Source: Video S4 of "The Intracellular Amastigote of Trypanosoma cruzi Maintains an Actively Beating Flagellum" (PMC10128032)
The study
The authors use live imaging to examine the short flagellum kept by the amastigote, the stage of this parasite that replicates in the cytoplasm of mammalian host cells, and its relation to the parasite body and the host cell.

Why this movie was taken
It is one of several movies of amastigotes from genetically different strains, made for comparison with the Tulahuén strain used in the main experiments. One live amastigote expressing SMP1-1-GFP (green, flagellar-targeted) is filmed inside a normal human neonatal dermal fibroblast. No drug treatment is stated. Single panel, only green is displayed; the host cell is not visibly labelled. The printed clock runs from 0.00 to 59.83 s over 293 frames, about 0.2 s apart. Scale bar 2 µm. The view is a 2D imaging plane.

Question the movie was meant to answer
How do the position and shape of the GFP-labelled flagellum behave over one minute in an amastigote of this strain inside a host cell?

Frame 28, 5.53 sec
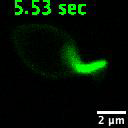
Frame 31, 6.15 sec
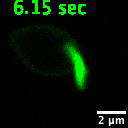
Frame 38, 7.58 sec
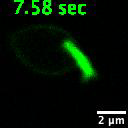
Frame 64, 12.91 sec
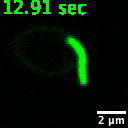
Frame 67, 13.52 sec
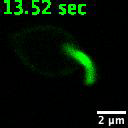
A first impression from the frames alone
Two opposite bends coexist in a flagellum only about 3 to 3.5 µm long, in both orders. Seen: clear S shapes at frames 217 and 273 (original-sense curve near the base, opposite curve farther out). The notes add the reverse order near frames 106 and 290. Frame 273 is sharp with no second tip trace, so its S is not two overlaid postures. Inference: curvature control differs along a very short axoneme, so the flagellum is not a single hinge switching between two states. A passive rod pushed at one point would less easily show both orders.

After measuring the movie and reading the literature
Tiny parasite flagellum bends two ways at once
Inside a host cell, the roughly 3.4 micrometre flagellum of one Trypanosoma cruzi amastigote takes an S shape in about one well-fitted frame in ten, nearly always with the base curved one way and the tip the other; whether this is a flat two-bend beat or a three-dimensional curve seen from one side is untested.

The amastigote of Trypanosoma cruzi keeps a very short flagellum that beats irregularly. The first reader saw S shapes in both orders and inferred different curvature control along it. The decisive test, 3D imaging, cannot be run on this 2D movie, and "both orders" did not hold up.

The S shape itself is there. I fitted each frame with a tube of variable curvature and with one bending a single way. In 25 of 257 well-fitted frames two opposite bends were needed, the usual curve near the base and the opposite one farther out. Frame 273 is clearest: +59 and -47 degrees over about 3.5 µm, with a residual 3.5 times larger for one bend, and a width like ordinary C-shaped frames. Simulated single bends were called S in 0 of 70 cases and blends or sweeps in 3 of 180. Against this, 12 of the 25 are broadened and only 13 are narrow along their whole length; four of those still have a smeared or faint second tip.

The reverse order passed in 2 of 257 frames, both dim at the ends; frame 106 failed. An unpenalised fit had called 63 reverse cases, mostly from end hooks, and the control recovered no reverse S. So the reverse order is neither established nor firmly excluded.

In other movies the same order appears in Tulahuén S1 (7 of 45, saturated, without its own control). Brazil S5 gave 0 of 133 at the strict limit and 5 weak cases at a relaxed one. S6 gave 0 of 88, but foreshortened.

My best reading, inferred, is an active flagellum whose base tends to curve one way while the distal half swings more, with little linear coupling between them (r = -0.17). That speaks against a single hinge. It does not show different motor control along the length, since an ordinary bending wave in a uniform axoneme also gives an S. A three-dimensional curve in projection remains open; the authors saw signs of rotation. Direction of bend travel was not determined (p = 0.31, power unknown).

The paper measures tip movement and does not describe S shapes; Figs S1 and S2 were known only by caption. In Chlamydomonas, 8-15 µm axonemes carry one wavelength per length, and a standing wave has been suggested at 4 µm or less. An S at about 3.4 µm is a familiar shape at an unusually small size, counted here in one flagellum, with weaker support from two others.

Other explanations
1. Projection of one out-of-plane (helical or rotating) curve. For: the authors report clear indications of 3D rotation; base or tip is dim in several S frames. Against: frame 273 is bright and evenly narrow, and a planar single arc cannot project to an S; a true 3D curve can. About 30%, not excluded. This is the first reader's own refutation test and it could not be run.
2. Exposure blending of two single-bend postures. For: broadening in 12 of 25 S frames and ghost tips in 138, 229, 240, 277; 3 of 180 blend or sweep controls called S. Against: normal width in 273, 172, 173, 180, 222, 223. Explains some frames; about 5% as a full explanation. Line-scan shear is unlikely: Methods give a spinning disk.
3. Passive bending against host structures. For: the host cell is unlabelled here and mitochondria lie near the flagellum in S1. Against: isolated amastigotes also beat. About 5%, untestable in this movie.
The claim of different curvature control along the axoneme is untested: an ordinary bending wave in a uniform axoneme also gives an S.

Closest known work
Nearest opened: PMC12709253 (opened, passages). Chlamydomonas axonemes of 8-15 µm have wavelength equal to length, so one full wave per short cilium is established; it cites earlier work as suggesting a standing wave at 4 µm or less, and its own cilia under about 5 µm did not reactivate. Same: about one wave fitted to the length. Differs: species, isolated axonemes, longer than 3.4 µm. 
PMC10128032 (opened, source): same flagella, tip motion only. PMC10470501 (opened, commentary): quasiperiodic and rotational beating, contrasted with base-to-tip waves of epimastigotes; no shape measurement. PMC11971395 (opened, passages): proximal-distal axonemal proteins alter beat type in Leishmania; long flagella; no amastigote beat in the passages read. PMC7595685, PMC9536576, PMC6737910: search openings only, not opened. 
Left as new: a frame count of S shapes, with controls, in an amastigote flagellum of about 3.4 µm.

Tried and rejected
Unpenalised curvature fits called 113 frames S (50 one order, 63 reverse) because weakly constrained ends hooked; replaced by penalised fits, after which only 2 reverse cases remained, so the order result depends on this choice. Direction of bend travel: signed loop area of proximal against distal curvature 0.080, null SD 0.077, p = 0.31; no synthetic travelling wave was put through it and frames are 0.2 s apart, so it is uninformative. A first Brazil fit used a crop that cut the flagellum. A cubic-axis fit flagged many opposite-sign Brazil frames that the refit did not support at the strict limit (0 of 133). S6 gave 0 of 88. Line-scan shear unlikely from Methods.

